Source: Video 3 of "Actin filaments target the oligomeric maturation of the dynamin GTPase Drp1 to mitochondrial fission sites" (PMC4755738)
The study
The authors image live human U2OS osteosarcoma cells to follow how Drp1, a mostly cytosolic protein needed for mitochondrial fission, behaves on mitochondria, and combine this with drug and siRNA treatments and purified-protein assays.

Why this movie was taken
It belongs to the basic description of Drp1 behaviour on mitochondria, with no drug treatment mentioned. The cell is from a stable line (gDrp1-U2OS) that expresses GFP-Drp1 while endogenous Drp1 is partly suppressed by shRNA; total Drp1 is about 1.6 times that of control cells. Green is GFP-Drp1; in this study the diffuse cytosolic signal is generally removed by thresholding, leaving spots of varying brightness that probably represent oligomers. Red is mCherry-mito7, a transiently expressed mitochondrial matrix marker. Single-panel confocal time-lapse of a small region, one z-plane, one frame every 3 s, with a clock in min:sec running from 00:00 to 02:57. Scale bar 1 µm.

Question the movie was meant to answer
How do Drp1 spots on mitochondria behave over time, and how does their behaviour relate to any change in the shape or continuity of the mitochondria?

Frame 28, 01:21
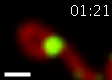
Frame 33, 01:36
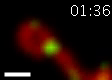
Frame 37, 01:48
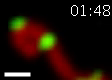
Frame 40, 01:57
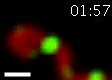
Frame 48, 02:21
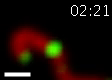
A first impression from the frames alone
The opening of the loop may be a missed fission at a three-way (lariat) junction. Seen: the body shows a closed-looking rim at 01:21-01:36. The large neck Drp1 spot loses much of its signal between 01:30 and 01:36, and by 01:39 a dark gap separates the lower arm from the neck. The arm lies near the neck again at 01:45-01:57, then stays apart from about 02:00, with Drp1 on its new free end while the neck keeps its own spot. The notes read this as a curled tubule uncurling. Inference: if the body was a true ring joined to the tail, cutting one arm at the junction would give the same sequence: Drp1 peak, Drp1 loss, separation, Drp1 on both sides. The conclusion that no division occurred covers only the body-to-tail path. An unfused end that simply peeled away is equally possible.

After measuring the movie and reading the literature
Looped mitochondrion opens at Drp1 spot, as published
In one cell, a ring-like mitochondrion opens into a hook within one 3-second frame next to a large spot of the fission protein Drp1, and the paper's own caption already describes this event as fission at a looped junction.

The mitochondrion begins as a ring-like body with a tail, and a large Drp1 spot assembles where the two meet. The first reader suspected that the body was a true loop and that Drp1 cut one arm at the junction, an event he thought had been missed. Whether both arms were joined beforehand cannot be tested here: there is one focal plane and only a matrix marker. Everything below concerns one event.

The opening is seen and abrupt. The dark centre is enclosed by matrix signal in 33 of 33 frames up to 01:36 and not at 01:39. This holds at three smoothing settings but fails with little or no smoothing, probably because of colour compression. A second measure agrees: the route through the lower arm falls from 1.07 to 0.52 of the upper route in one 3-s step. The neck spot stretches towards the lower arm at 01:33 and falls from a mean of 236 to 149 between 01:30 and 01:36, then recovers. The bottleneck measure picks out an ordinary fission in Video 2, where it drops from 0.76 to 0.19 in one frame.

Several results weaken the case for a cut. The freed arm has no Drp1 in its first open frame; signal appears there only afterwards. The body looks closed again at 01:48 and 01:54, in 2 of 27 frames after opening, so a nearby arm can look joined. Drp1 loss is not specific: of three such episodes at the neck, only one preceded an opening, and in Video 4 a similar loop stays closed in 18 of 18 frames while its junction spot falls from 243 to 86. In favour of a cut, later closure is fleeting, whereas the earlier one never lapsed.

The event was not missed. The authors caption this movie 'multiple Drp1 merging events, followed by fission at a looped junction', and Figure 2-figure supplement 1A shows it. Its last panel, at 60 s, matches frame 35, the open hook. Figures 1, 2 and 3 show other mitochondria. Residual Drp1 on one or both new ends is reported separately. Fission at three-way nodes is also a standard element of network models (PMC3486901).

I conclude that this is most likely fission of one arm of a loop, about 65%, already reported by the source paper. An unfused tip that peeled away remains at about 30%. The role of Drp1 as the cutter is inferred. What is added is the timing and the caution that this single example does not exclude peeling.

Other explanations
1. An unfused tip was folded against the neck and peeled away (about 30%). For: apparent closure at frames 37 and 39 after opening; the freed end bare of Drp1 at frame 34; non-specific Drp1 dips. Against: no gap in 33 of 33 earlier frames, whereas later contact lasts a frame at a time.
2. An indented or flattened body that unfolded, not a ring (about 4%). For: most ring-shaped mitochondria after CCCP have no through hole (PMC5762872). Against: it opens into a tubular hook, and no drug is mentioned.
3. Focus shift, splice or compression (about 1%). For: the checkerboard disturbs the junction. Against: total red and frame-to-frame change are steady at frames 33-34, and the hook persists to the end.

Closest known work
PMC4755738 (source, opened in passages): nearest; same event, same movie, same interpretation. What is left as new is only the frame-by-frame timing and the caution about ring continuity.
PMC3486901 (opened in passages): models tip-to-side fusion and fission at three-way nodes, and loops, as ordinary network reactions, and warns that some apparent branch nodes are optical overlays. It does not, in the passages read, follow Drp1 at such an opening.
PMC5762872 (opened in passages): most CCCP-induced ring mitochondria have no true hole; a different condition, relevant to the indentation rival.
Other hits were seen as titles and openings only; none describes a Drp1-marked loop opening.

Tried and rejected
The enclosed-hole test with 0 or 0.5 pixels of smoothing does not separate closed from open frames. The angular rim profile worked only while the hole existed. The spot tracker of a check jumps between spots; the tracker of a check is continuous but may still switch in frames 1-21. The route ratio is uninformative from frame 42, where both routes pass the same neck. The first frames of the Video 2 bottleneck trace are confused by another mitochondrion. Red under the Drp1 spot was not used to measure constriction because of colour compression.

